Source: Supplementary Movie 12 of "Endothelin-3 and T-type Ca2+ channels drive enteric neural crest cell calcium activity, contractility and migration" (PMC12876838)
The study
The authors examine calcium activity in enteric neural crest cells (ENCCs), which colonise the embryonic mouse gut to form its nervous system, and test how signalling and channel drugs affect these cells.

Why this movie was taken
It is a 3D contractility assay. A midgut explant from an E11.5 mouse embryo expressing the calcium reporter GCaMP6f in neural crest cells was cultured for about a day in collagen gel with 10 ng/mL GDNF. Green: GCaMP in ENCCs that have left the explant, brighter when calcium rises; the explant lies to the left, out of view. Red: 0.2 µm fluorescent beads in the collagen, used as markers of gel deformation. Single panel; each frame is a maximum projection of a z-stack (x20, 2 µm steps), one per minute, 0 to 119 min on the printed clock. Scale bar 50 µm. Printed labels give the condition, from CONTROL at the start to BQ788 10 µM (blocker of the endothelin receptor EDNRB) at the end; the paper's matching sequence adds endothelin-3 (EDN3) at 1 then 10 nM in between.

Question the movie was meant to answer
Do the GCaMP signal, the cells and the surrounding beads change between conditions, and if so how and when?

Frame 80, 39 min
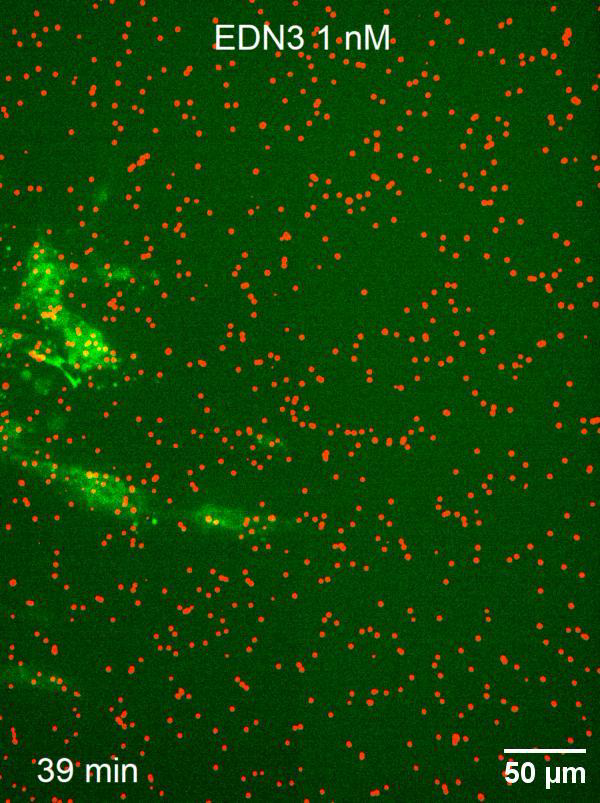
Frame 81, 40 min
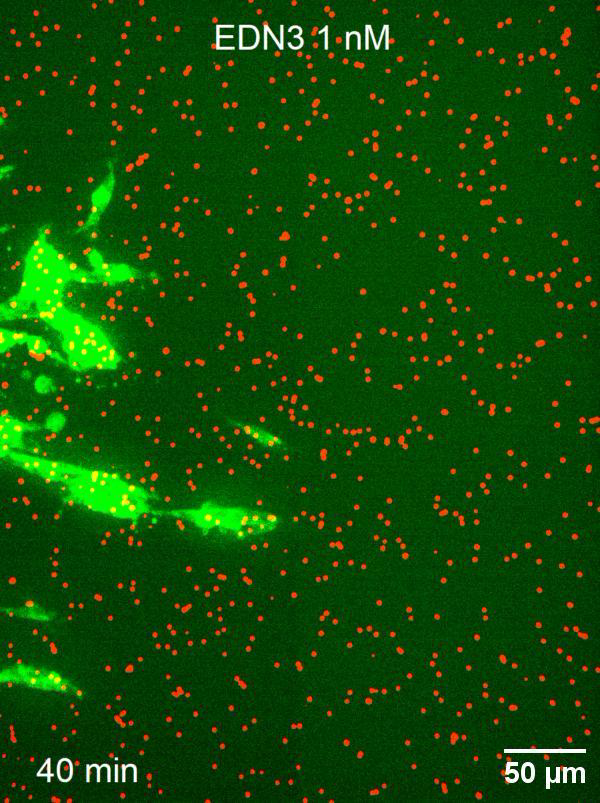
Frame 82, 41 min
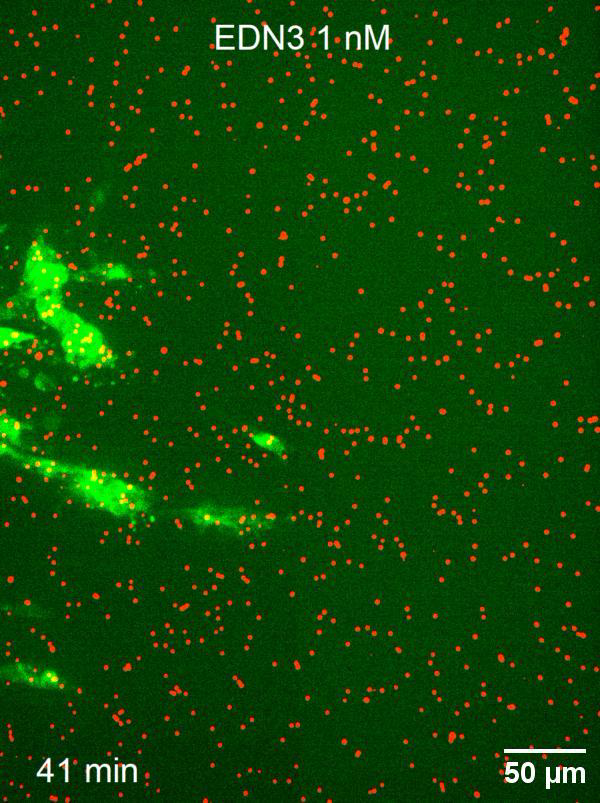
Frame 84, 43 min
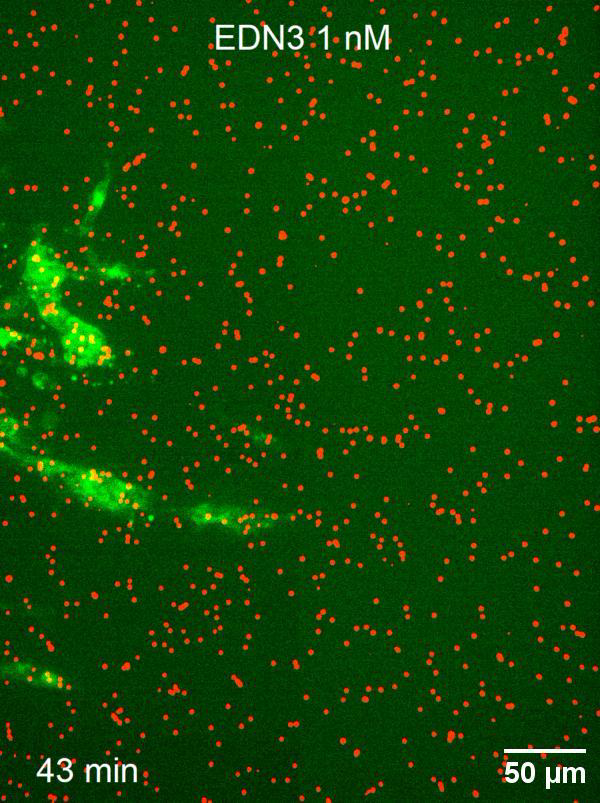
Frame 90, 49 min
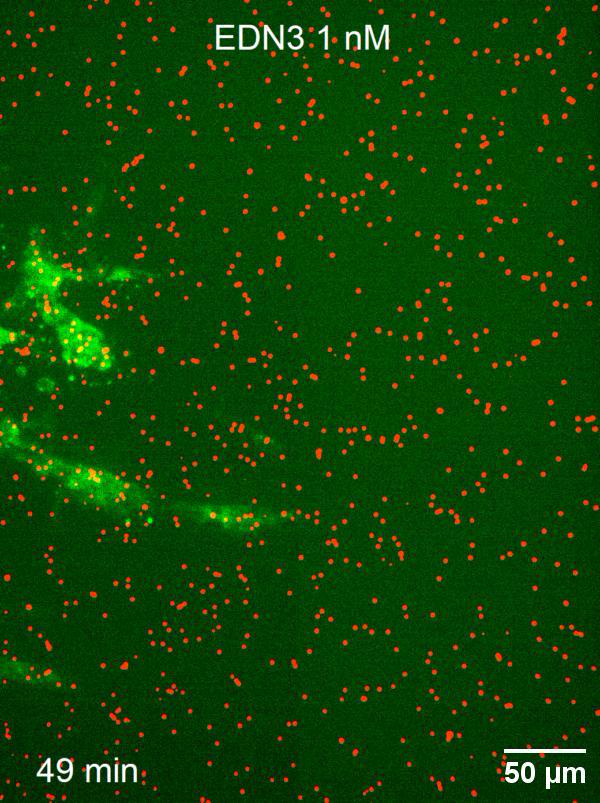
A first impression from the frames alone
Outgrowth-wide calcium rise and gel contraction begin within the same minute after EDN3. At 40 min GCaMP rises across the pair, small neighbours, chain, edge strands and the untouched isolated cell. In the same minute beads start moving toward the explant and the sides of the field begin to converge, fastest at 40–41 min (about 1 µm per minute). Control shared rises at 25 and 28 min had no such mechanical result. The convergence cannot be stage drift. A diffusing ligand acting through EDNRB, stored calcium and myosin is the likely inference. Part of the 40 min motion is probably recovery from the 39 min handling jolt.

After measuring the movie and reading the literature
EDN3 triggers calcium rise and gel pull together
In the one explant shown, within the same one-minute frame after the first endothelin-3 dose, calcium rose in all ten cell regions measured and the surrounding gel began to be squeezed and pulled, a result that the source paper itself reports and plots from this movie.

First, what cannot be said. The bead assay is shown once, without vehicle alone, at one stack per minute. It cannot prove that calcium causes the force, and stored calcium and myosin are untested here.

The observation itself is correct. One frame after the 1 nM label, calcium rose in 10 of 10 cell regions by at least 3.4 control SD, and in 8 of 10 above every control frame, while empty gel did not change. The other two, partly clipped by saturation, had flashed brighter once in control. In the same step the top and bottom of the bead field converged by 0.21%, about 16 times the control scatter. Of 403 beads away from the midline, 361 moved toward it, against 188 of 393 during the handling jolt one minute earlier. The strain is present across the field and weakens away from the explant. It is not stage drift or magnification. The reader's caveat was right: translation at 40 min mostly undoes the jolt, and net motion toward the explant is clear from 41 min.

Three results narrow the claim. At 10 nM, calcium rose at 65 min but strain began at 66, so the same-frame start holds for one of two additions. The control rises at 25 and 28 min were local, so they do not show that a shared rise without EDN3 leaves the gel still. A small shared calcium rise at the BQ788 addition came with relaxation.

BQ788 returned the strain to its pre-EDN3 level within about ten minutes, which supports EDNRB dependence in this movie. The burst faded in 2-3 min while strain kept growing, so the first burst alone does not set the force. Mesenchyme in the off-screen explant remains a possible contributor.

Other movies have no beads. Movie 3 shows a field-wide surge after 10 nM EDN3 at E12.5, not after 1 nM at E11.5.

The source paper already says this. Its text states that bead speed rose abruptly right after EDN3; Fig. 6a shows the converging vectors at 41 min, Fig. 6b the calcium peak and displacement, Fig. 6d,e nine and four experiments. In Fig. 6c the steep movement follows calcium by roughly 4-5 min. Fig. S17 shows one cell retracting after a flash. The nearest earlier paper opened, PMC5131347, reports EDN3-evoked shape changes in 10-15 min.

Verdict: real and ordinary for this paper. The strain fit only separates contraction from the jolt. Vehicle alone, then EDN3, in one plane imaged every second would settle the order.

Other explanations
1. Stage drift or handling jolt. For: each of 3 additions moves the field; most of the 40 min translation cancels the 39 min jolt. Against as cause of strain: 2 of 3 jolt frames (39, 65) carry no y strain; the third (90, BQ788) already carries expansion of +10.8e-4, the opposite sign. About 5% for the strain; near certain as part of the 40 min translation.
2. Gel swelling or settling after fluid addition. For: no vehicle addition; BQ788 carries DMSO and EDN3 water (Fig. S18). Against: two EDN3 additions compress, and strain persists 50 min and returns only to its starting value. About 5%.
3. Calcium evoked by pipetting. For: shared rises at 65 and 90 min, including with BQ788. Against: in 9 of 10 regions the 40 min rise is larger than at 90 by at least twofold to many times, and it follows the jolt frame except for one streak. About 10% as main cause.
4. Contraction of explant mesenchyme. For: the pull centres off screen; alpha-SMA cells lie beside crest aggregates (Fig. 2g). Against: reversed by an EDNRB antagonist; paper assigns it to crest cells. Not excluded, about 15% as a major share.
5. Codec or display artefact: no duplicate frames, beads tracked in red. Under 1%.

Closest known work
PMC12876838 (source, opened): same finding from this movie; differs only in using mean x displacement and not separating the jolt. PMC5131347 (opened in part): nearest earlier work; EDN3 changes mouse and chick ENCC shape in 10-15 min with a solvent control; no calcium or traction in the passages read. PMC9818396 (opened in part): vascular smooth muscle spheroids respond to agonists within 5 min; different cells. PMC4757826 (abstract only): tissue stiffness and ENCC migration. Left as new: only the strain fit, frame-level timing and the jolt separation, which are analysis detail.

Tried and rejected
Pure translation (8 of 8 columns converge). Magnification or focus (x strain near zero). Jolt as source of strain (0 of 8 columns at 38-39). Duplicate or spliced frames (none). The 25 and 28 min events as matched controls (local). My own first wording that 10 nM gave only a small calcium rise: with background removed, the left-edge cell region rose by 91 and the lower edge strand by 64 grey levels, so the rise was strong there and weak elsewhere. Tissue motion locked to the ATP surge in Movie 8: slow drift already under way, uninformative. Five literature searches found no earlier EDN3-evoked traction in enteric crest cells; the search covers titles and abstracts of open papers only.

